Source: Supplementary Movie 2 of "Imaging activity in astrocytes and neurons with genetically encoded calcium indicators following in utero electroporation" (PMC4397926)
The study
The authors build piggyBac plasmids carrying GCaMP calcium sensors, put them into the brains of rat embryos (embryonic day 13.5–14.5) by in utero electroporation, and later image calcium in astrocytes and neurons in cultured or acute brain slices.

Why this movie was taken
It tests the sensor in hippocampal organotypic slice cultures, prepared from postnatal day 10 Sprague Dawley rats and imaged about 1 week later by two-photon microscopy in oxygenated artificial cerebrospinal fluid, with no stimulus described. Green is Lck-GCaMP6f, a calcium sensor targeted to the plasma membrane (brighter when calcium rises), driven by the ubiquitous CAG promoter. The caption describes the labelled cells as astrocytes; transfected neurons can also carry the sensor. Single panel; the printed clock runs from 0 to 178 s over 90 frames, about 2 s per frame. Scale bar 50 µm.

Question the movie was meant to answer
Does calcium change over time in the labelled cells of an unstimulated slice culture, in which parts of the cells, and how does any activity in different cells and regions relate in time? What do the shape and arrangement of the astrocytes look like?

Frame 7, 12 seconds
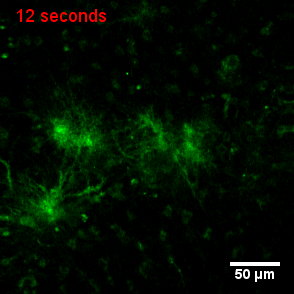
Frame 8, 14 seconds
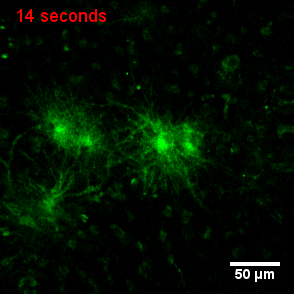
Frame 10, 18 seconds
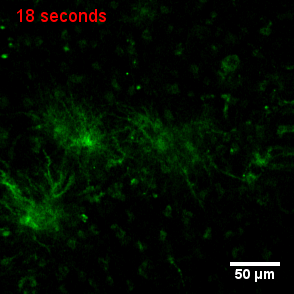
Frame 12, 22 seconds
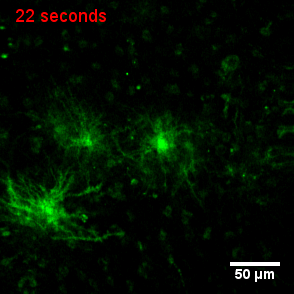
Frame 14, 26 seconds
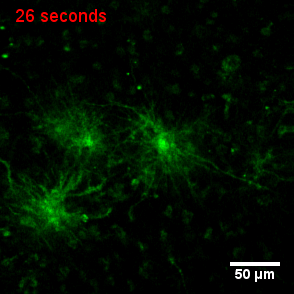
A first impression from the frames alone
The same three separated sites light together at 12 s and again at 38 s. Seen: at 12 s the outer centre, the farther central core (with a similar two-lobed shape) and the feathery hub are all bright. At 38 s the same trio is bright again, joined by the nearer core and the distant compact arbor. The inner centre beside the outer one does not clearly join either time. Inference: the repeated membership suggests a recurring ensemble with a common drive, such as a neuronal burst in a fibre pathway reaching selected cells, rather than a wave through adjacent cells. Two repeats are few, and the sites were chosen after the fact.

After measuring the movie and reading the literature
Three separated glial sites brighten together twice
In one cultured rat brain slice, three glial sites (putative astrocytes) 82–152 µm apart brightened in the same 2-second frame on two occasions, somewhat more often than chance predicts, but two coincidences cannot establish a fixed group or a cause, and the authors already describe activity between these cells as correlated.

Tests that would decide the claim (a longer or second recording, faster sampling, identified neurons, blockers) are not in these files. What follows is two coincidences in one movie.

Putative astrocytes in this unstimulated hippocampal slice culture show large calcium rises for about 90 s and then quieten. The first reader noted that the outer centre of the left pair, the far core of the central cluster and the feathery hub were bright together at 12 s and 38 s. That is correct: all three cross threshold in the same frame both times, from near or below baseline to between +62% and +243%, whatever the exact region. They are 82–152 µm apart. Drift is under half a pixel and quiet background does not brighten.

Three corrections. The inner centre's silence is uninformative because it is nearly flat throughout. The events are not copies: at 12 s the hub falls while outer and far rise and the nearer core follows; at 38 s only the hub persists. And membership is loose: outer and hub each fire three more times in 90 s without the trio, and far's upper lobe fires alone at 4 s.

Is it beyond chance? Allowing for choice among 35 triples, a repeated triple has p of about 0.02–0.03 at the paper's threshold, but 0.06–0.07 at a lower one. Pair coincidences are twice expectation, p about 0.01, but p=0.08 without the two chosen frames. Against the claim, the peak number of co-active sites is unexceptional, outer-hub traces correlate at -0.17, left-hub territory onsets do not correlate (p=0.29), far-hub correlation vanishes without the two frames, and two other frame pairs resemble each other as much or more.

Cause is untested. If a burst drove both events, other structures might respond too; the rest of the field is quiet at 12 s and active at 38 s, giving no consistent companion. Intermittent shared input recruiting varying cells remains my best inference, at about even odds, with chance a close rival. Fast spread through unlabelled cells is unresolved at 2 s per frame.

The authors already write that activity between astrocytes in this movie appeared highly correlated, and suggest oscillating neuronal networks. Figure 4B plots the far core's two peaks but not outer or hub; Figure 7 gives rates only. Elsewhere, a minority of astrocyte pairs about 100 µm apart synchronize in vivo, insensitive to spike suppression, and long-range astrocyte synchrony accompanies seizures in slices. What is left as new is only this trio's two coincidences, too few to build on.

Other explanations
1. Chance coincidence in a busy first 90 s, with the trio chosen afterwards (about 35%). For: any-triple p up to 0.07, maximum co-active count unexceptional (p=0.06–0.27), p=0.08 without the two frames, outer-hub trace correlation negative, no consistent companion activity. Against: at the 45% threshold most surrogates, including jitter that keeps slow rate changes, give p≈0.007–0.03 for a repeated triple and about 0.01 for pairs.
2. A fixed ensemble selected by innervation or coupling (about 8%). For: 2 of 2 far-core events in 90 s fall with outer and hub. Against: n=2; upper lobe of far fires alone at 4 s; outer and hub each fire 3 times without the trio; time courses differ; far has small solitary events at 140–144 s.
3. Fast spread by gap junctions, ATP or unlabelled cells (about 6%). For: not resolved at 2 s per frame. Against: no intermediate front is seen, and up to 152 µm would have to be covered within about a frame.
4. Imaging artefact (about 1%). Against: stable background and position, inner centre flat.

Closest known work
Nearest: PMC4397926 (opened), the source itself: same cells, states between-astrocyte correlation and suggests network oscillation. Left over: only the naming of this trio at 12 and 38 s and the surrogate test, on n=2.
PMC2424136 (opened, passages): rat cortex in vivo; weak overall correlation (r<0.15) but 382 of 2662 astrocyte pairs significantly synchronized, mean separation 101–110 µm; events insensitive to spike suppression. Same: sparse synchronous pairs at similar distance. Differs: in vivo, pairs rather than a recurring trio in the passages read; it weakens the presumption of neuronal drive.
PMC4471369 (opened, passages): low-Mg slices; long-range astrocyte synchrony during seizure-like events, coupled to neurons and reduced by carbenoxolone. Differs: induced seizures, larger populations.
PMC11062919 (opened, passages): local transmitter release alters calcium in the wider astrocyte network, partly through Cx43, over minutes. Differs: uncaging, slower.
Not opened, abstracts only: PMC10177371 (astrocytic ensembles review), PMC5519671 (recurrent synchronized astrocytes in vivo).

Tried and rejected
Frame-wide brightness or motion artefact: rejected.
Unique likeness of 12 and 38 s: rejected. Their brightening maps (r=0.67) rank third of 990 frame pairs, behind 48/76 and 38/76 s, and seventh with the hub excluded.
Strong field-wide synchrony: rejected. Block correlation is 0.67 within 10 px and about 0.02 beyond 80 px.
Consistent companion activity marking a shared drive: not found; at 12 s fibres and the rest of the field are quiet, at 38 s some are active.
Acute slice as a clean negative: rejected.
Selectivity from the silent inner centre: rejected, it is nearly flat throughout.

